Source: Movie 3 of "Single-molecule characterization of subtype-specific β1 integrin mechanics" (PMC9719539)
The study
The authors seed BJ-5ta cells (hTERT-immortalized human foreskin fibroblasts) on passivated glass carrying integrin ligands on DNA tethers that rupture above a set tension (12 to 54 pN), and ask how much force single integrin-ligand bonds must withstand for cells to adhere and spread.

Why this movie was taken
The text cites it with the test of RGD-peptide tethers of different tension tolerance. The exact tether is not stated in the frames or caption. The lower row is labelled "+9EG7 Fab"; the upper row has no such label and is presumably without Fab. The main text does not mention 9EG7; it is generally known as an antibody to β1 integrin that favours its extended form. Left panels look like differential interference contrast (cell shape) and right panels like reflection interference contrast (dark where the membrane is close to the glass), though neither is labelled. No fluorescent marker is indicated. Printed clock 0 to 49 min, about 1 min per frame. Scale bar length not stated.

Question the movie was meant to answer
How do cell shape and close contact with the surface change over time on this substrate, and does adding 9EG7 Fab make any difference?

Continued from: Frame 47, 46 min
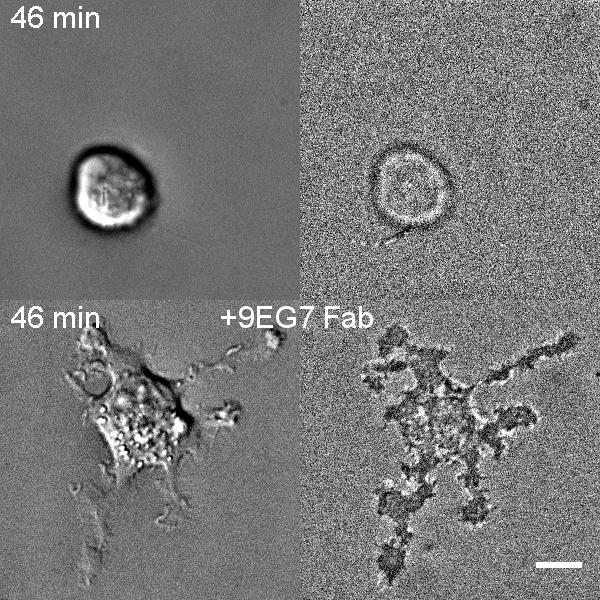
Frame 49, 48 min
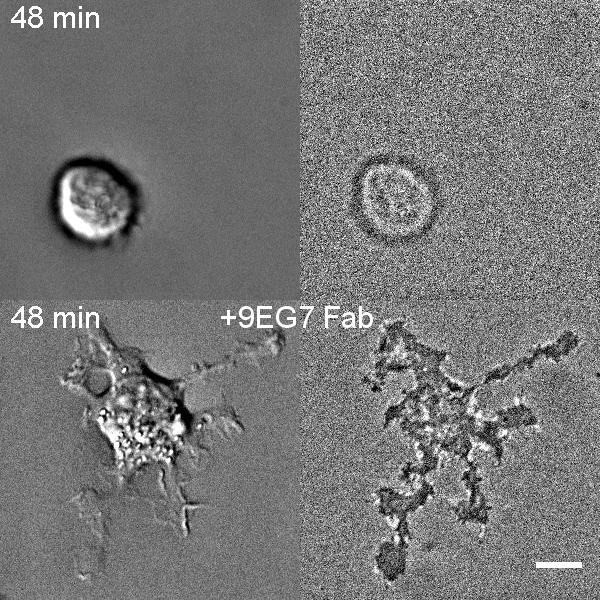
The Fab-treated fibroblast keeps its multi-armed hold while actin reshapes the membrane over it. The long arm's compact knob loosens by 47 min and becomes a flatter fan at 48, with its dark track almost unchanged, so the bunching was temporary and cost little adhesion. The side cluster's lumpy ruffle likewise opens into a spiky flap. The process beside the first foothold first widens into a loop at 47 min, then draws into a straight ridge with a side spike by 48, probably a fold or actin bundle under tension. Its tip shows only a bright trace beyond the dark contact, so the new end is probably still above the glass. Bright patches interrupt the contact just behind the first foothold's tip, yet the tip itself stays dark, another local loss without release.

Without Fab, the cell moves over the thread's former position by 47 min, leaving a bright streak there, then shifts another way by 48 with no trace left. Even if that filopodium pulled briefly, it did not anchor the cell, which still bears short spikes.

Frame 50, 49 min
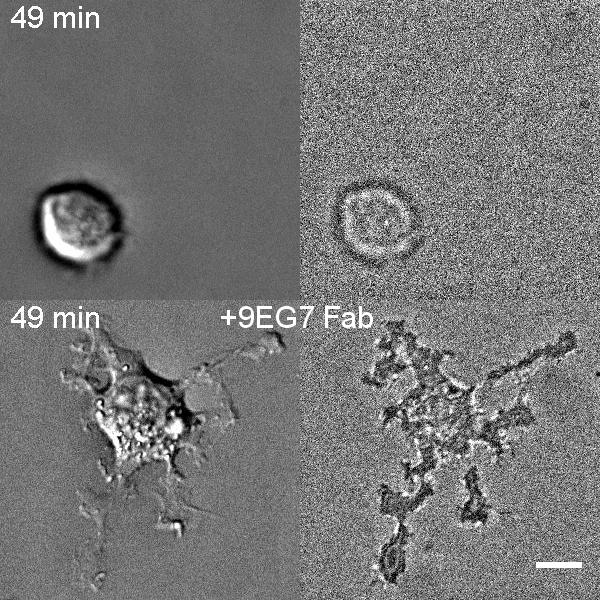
The Fab-treated fibroblast ends the movie still anchored by several arms and still remodelling them. A thin sheet now spans the long arm's root and the side cluster, without a matching dark zone, so it is probably mostly above the glass, like earlier veils. The long arm's track becomes straighter and more continuous. Beside the first foothold, the straight ridge breaks down, and the outer contact survives as a dark island separated from contact under the body; membrane between them probably lifted as bonds or tethers failed. A new filopodium-like thread reaches sideways from this island, with a faint trace near the glass. Contact behind the first foothold's tip rejoins while the tip's interior brightens, another local exchange.

Without Fab, the cell moves another third of its width, still round, with only a short spike at its trailing side and no lasting close contact. The contrast fits 9EG7-extended β1 integrin favouring stable adhesion, but one cell followed throughout per condition cannot prove it.

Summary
Fibroblasts spread when actin pushes membrane outward, integrins bind ligand, and myosin loads those bonds. Here, each ligand hangs on a DNA tether that breaks above a set tension, so lasting adhesion requires bonds to stay below that limit or share load. Both main cells begin round, without broad close contact. The Fab-treated cell stays in place and extends a first foothold by 2-8 min, then several branched contacts by 12 min. A long filopodium appears at 16-18 min, is mostly in dark contact by 24 min, widens into an arm by 27 min and is unbroken by 29. Further arms follow, and contacts repeatedly lift and re-form until 49 min. Its footprint near the glass grows about fourfold, levelling off after about 40 min. The body remains thick, so the cell grips through separate arms rather than a broad lamella. The cell without Fab stays round and its footprint does not grow. It drifts at first, then wanders within about a quarter of its width from 8 to 33 min, with fine changing spots under its centre and short-lived threads from 10 min. By 35 min the spots are gone, and it travels about 2.5 widths by 49 min. Tether rupture probably contributes, although rupture is not imaged.

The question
The movie answers partly. The change over time is clear: at 0 min both cells are compact; by 12 min the Fab-treated cell has branched close contacts, and at 27, 43 and 49 min it is held by several arms. The cell without Fab remains round at all these times and is held loosely at best. This fits 9EG7 Fab helping β1 integrin form adhesions that hold on this substrate. A plausible route is that 9EG7 makes α5β1-fibronectin bonds last longer at low force, as seen in force-clamp experiments [PMC9679427], so bonds could survive at loads the tether tolerates; the movie does not test this. Nor does it prove a Fab effect: only one cell per condition is followed throughout, the treated cell already had dark contact spots at 0 min, cell health may differ, the exact tether is unstated, and the upper row is only presumed to lack Fab. In another movie of this study, a cell on a tether labelled RGD 54 pN spreads a broad lamella by 25 min, so the Fab-treated cell's spreading is still partial.

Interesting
1. A filopodium becomes a lasting arm. Its track forms at 16-24 min, widens by 27 min and persists to 49 min, suggesting that early filopodial adhesions guide later membrane. In spreading rat fibroblasts, filopodial adhesions matured where nearby membrane cycled over them [PMC4167701], which fits the ruffles seen along this arm. The sequence is fairly clear; the mechanism is a guess. Imaging actin, talin and myosin-X, with formin or Arp2/3 inhibition, would test it.

2. Close contact is lost and regained in the same places, as in the first foothold at 27-29 and 40-41 min. Surviving ligand may allow rebinding, or membrane may simply settle without bonds. I am confident of the lifting, not of rebinding. Fluorescent rupture-reporting tethers imaged with paxillin would separate these.

3. The cell without Fab seems to have a weak grip and then lose it. Its median step is about a tenth of its width per minute from 8 to 33 min and about a third afterwards, and the spots under its centre vanish as it speeds up. Short-lived bonds that use up local tethers would explain this, as would a change in flow or in cell health. Confidence is good for the change in motion, low for the cause. Adding Fab or a control Fab midway, or using unbreakable tethers, would test this across many cells.

